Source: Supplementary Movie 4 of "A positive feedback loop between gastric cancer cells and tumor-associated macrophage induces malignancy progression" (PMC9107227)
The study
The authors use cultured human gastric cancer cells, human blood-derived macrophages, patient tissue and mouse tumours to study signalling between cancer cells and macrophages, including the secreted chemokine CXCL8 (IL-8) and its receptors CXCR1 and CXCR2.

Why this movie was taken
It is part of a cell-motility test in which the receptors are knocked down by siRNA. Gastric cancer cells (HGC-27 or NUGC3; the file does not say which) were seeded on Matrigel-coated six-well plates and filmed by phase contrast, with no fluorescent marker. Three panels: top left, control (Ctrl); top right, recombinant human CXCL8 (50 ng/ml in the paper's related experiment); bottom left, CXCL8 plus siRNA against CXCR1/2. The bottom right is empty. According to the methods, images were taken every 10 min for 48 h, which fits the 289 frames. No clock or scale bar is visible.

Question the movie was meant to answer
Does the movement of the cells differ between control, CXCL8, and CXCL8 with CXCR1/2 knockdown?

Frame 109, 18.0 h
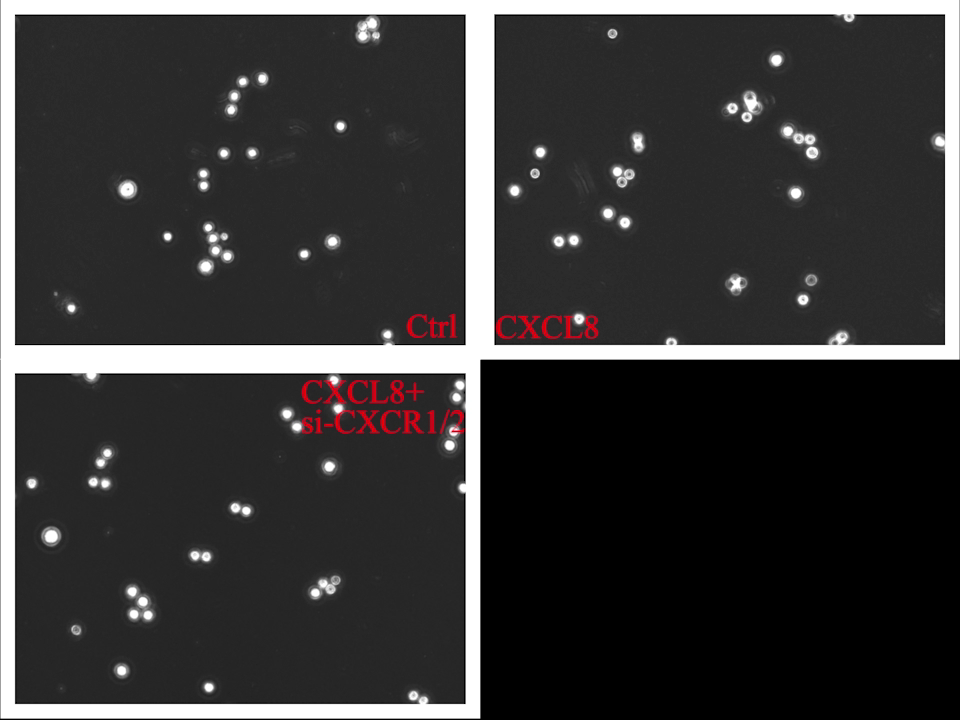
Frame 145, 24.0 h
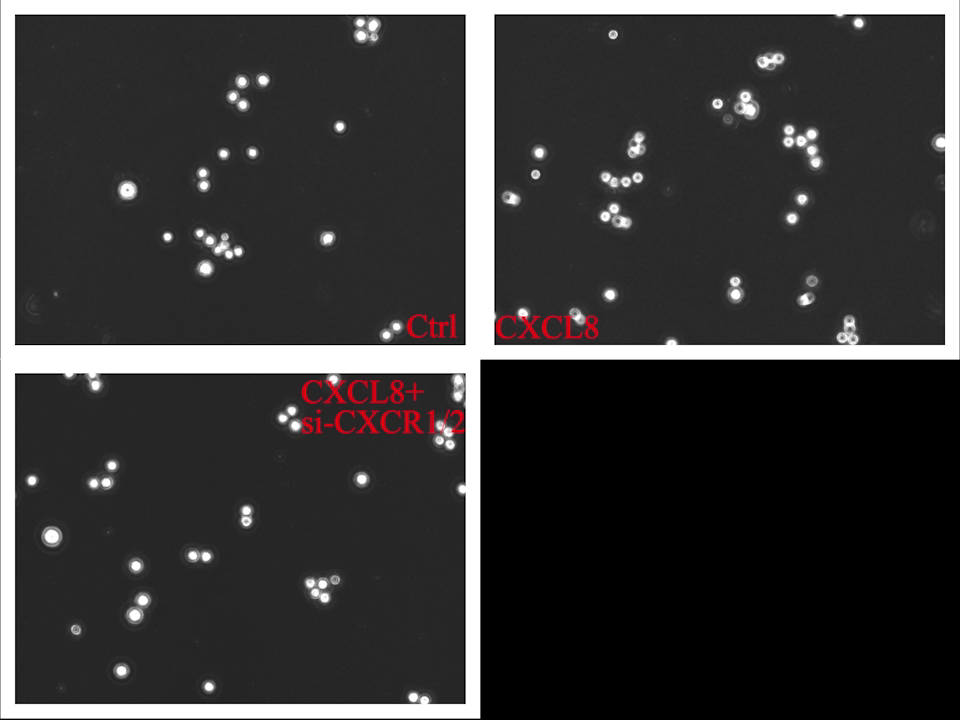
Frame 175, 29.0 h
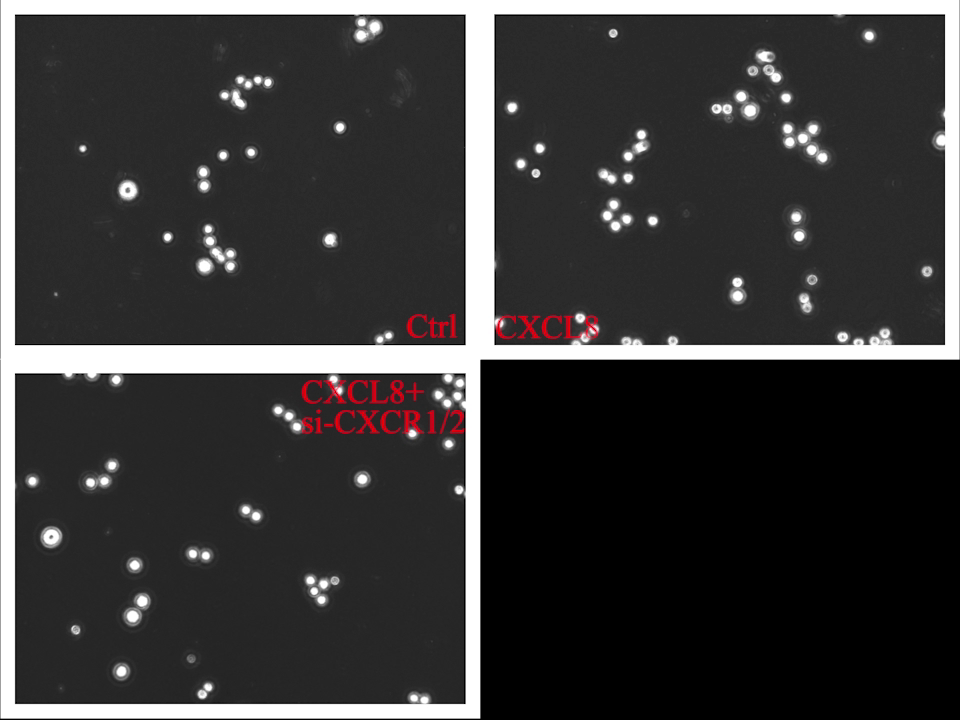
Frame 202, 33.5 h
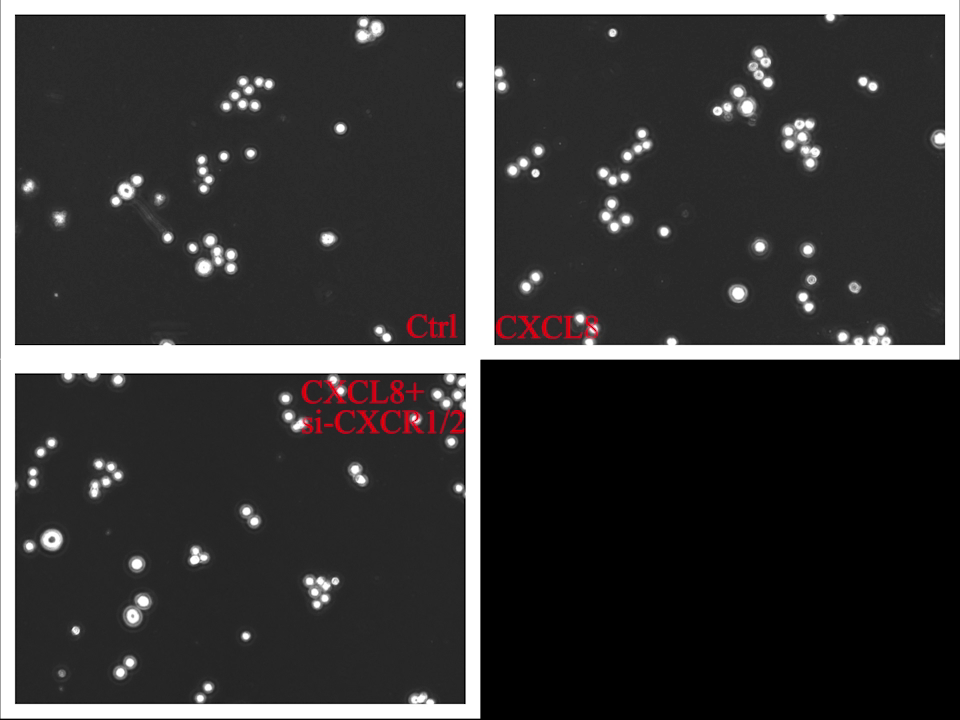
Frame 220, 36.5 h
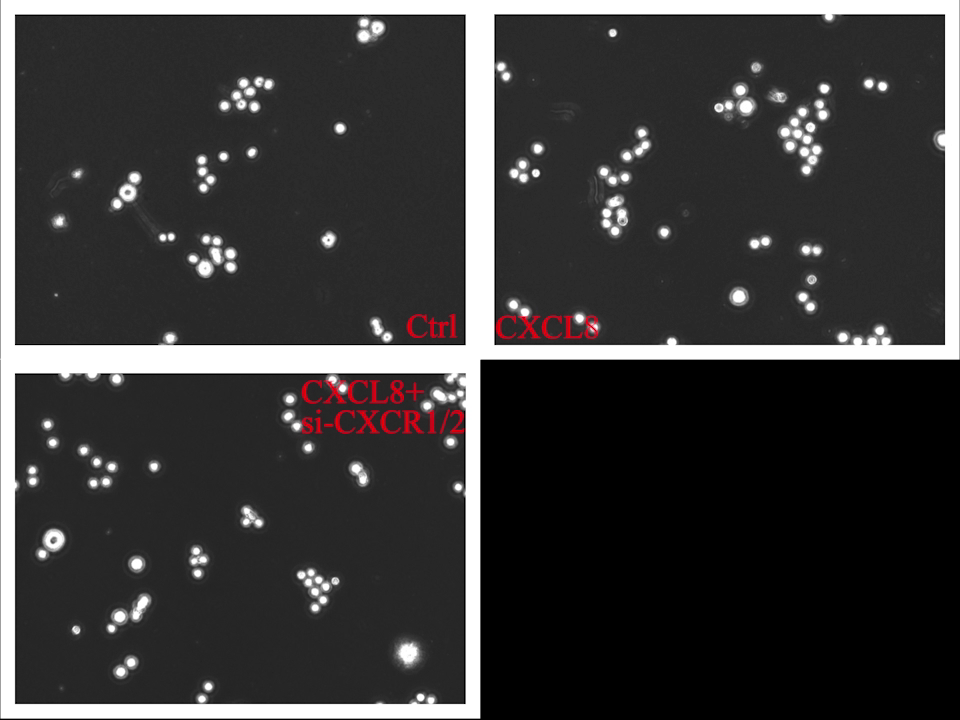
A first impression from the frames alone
A small partner is taken back by its large sister about 11 h after they appeared separate. Frames: the small round body sits against the large one from about 20 h to 30.2 h, and only one body remains at 31.5 h. The earlier close inspection saw a shared waist at 30.7–31.0 h. Established: a failed cleavage usually regresses much sooner, but unsevered intercellular bridges can persist. Inference: abscission may have stayed incomplete for most of a cell cycle and then reversed. Late fusion or engulfment are alternatives. Such delayed reversal would hide polyploidisation from a short movie.

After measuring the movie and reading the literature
Small cell disappears into its large partner
In one filmed gastric cancer lineage, a body opened into four lobes that became one large and one small round cell, and eleven hours later the small one joined the large one within about 20 minutes to leave a single round body, but the movie cannot show whether the two cells fused or one merely came to lie over the other.

What cannot be tested comes first: this is one event in unlabelled, saturated, single-plane phase contrast. Membrane fusion, cytoplasmic exchange and a persistent bridge are all untested.

What is seen is clear. In the CXCL8 field a small round cell sits against a large one from frame 119/120 to 185 (19.7-30.7 h). At 186 they share a waisted outline, at 187 they are an oval, by 189 a disc, and the body stays single until frame 236, about 8 h. No frame is duplicated or spliced.

The history matters. Two touching cells became one body at frames 26-28. It opened into four lobes at 107; at 119-120 three became the large body and one the small. After the re-joining the body opened again into many lobes at 237-240 and partly coalesced. "Sister" is therefore reasonable, but the division was not an ordinary one.

The main rival is that one cell simply came to lie over the other. Three pairs in the same panel do this, forming a perfect disc for 40-60 min and then separating. I used them as a control. After the event the outline is 15-20% larger than hiding predicts and within -7 to +2% of what merged spheres predict, at three thresholds. But the three controls themselves reach 14% above the hiding prediction, so the margin is small. The summed intensity also fell at joining, and the first joining at 26-28 fits neither prediction. Neighbouring sisters can divide within 10 min of each other, so four lobes could also come from two stacked cells. In favour of coalescence remain the waisted outline, the common origin and the 8 h as a single body. I put real coalescence at about 50%, stacking or a pile at 40% and engulfment at 8%.

Recurrence was not fairly tested: 0 of 5 other movies, three of them seen only as overview frames. In two movies probably of the other cell line, touching cells blend over hours, also in control panels; nothing points to CXCL8.

The paper reports migration tracks and distances only. The nearest work I opened, PMC6721694, already describes joining of touching cancer cells and multipolar division of the resulting polyploids, and cites sister-cell fusion after radiation. What would be new is only the 11 h delay after a four-lobed division, if a labelled movie showed it to be fusion.

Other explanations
1. Small cell over or under the large one, or a compact pile of intact cells: about 40%. For: 3 clear reversible stacks in this panel, each a perfect disc while stacked; their footprint reaches 14% above the hiding prediction; sister cells elsewhere divide within 10 min of each other (frames 240-241), so two stacked sisters could give four lobes at 107 and a pile of four could give many at 237; intact boundaries can be invisible in the other cell line. Against: the body is single for 8 h against 40-60 min in the controls; the waisted outline at 186; the broader outline and bright core afterwards. Roundness (circularity 0.99) argues only against a side-by-side pile, not a vertical stack.
2. Engulfment (entosis): about 8%. Volume would be conserved and the saturated core would hide an inner cell. Against: 10-20 min is fast (established knowledge) and no inner vacuole is seen.
3. Splice, focus jump or drift: under 2%.

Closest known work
PMC6721694 (opened as keyword passages), the nearest: MGC-803 and MCF-7 pairs fuse spontaneously at about 0.2% and 0.4% (6.7% and 4.1% after heat), fusion lasting on average 123.5 and 46.9 min; polyploid cells from cytokinesis failure or fusion divide multipolarly more often than bipolarly. Same: joining of neighbours followed by multi-lobed division in cultured cancer cells. Different: heat; joining there is slower than the 10-20 min here. Its references include Sasaki and Hayashi 1979, 'A nuclear thread bridging the sister cells prior to radiation-induced cell fusion' (title only), so late sister fusion has precedent.
Abstract only: PMC5823655 (abscission stalls in non-adherent fibroblasts), PMC9957731 (polyploid giant cells by multipolar endomitosis and failed cytokinesis), PMC3382600 (multi-daughter division under confinement).
Left as new: only the detail that a product of a four-lobed division re-joins its large partner after about 11 h, and only if it is real fusion. I did not find that detail in the passages read.

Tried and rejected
- Duplicated or spliced frames: none.
- Stacking control: weaker than it first looked. Once the controls' own excess over the hiding prediction is allowed for (up to 14%), this event (15-20%) is only marginally different.
- Automated pair-to-single search: many hits are cells walking apart or linking errors, e.g. (331,242) and (534,150); it timed out. Not used as a count.
- Calibration on ordinary divisions: spoiled by neighbours and wrong positions, crashed at the highest threshold. Not used.
- CXCL8 effect: one event cannot test it; slow coalescence occurs in Ctrl panels too.
- Persistent bridge versus fusion: no test possible.

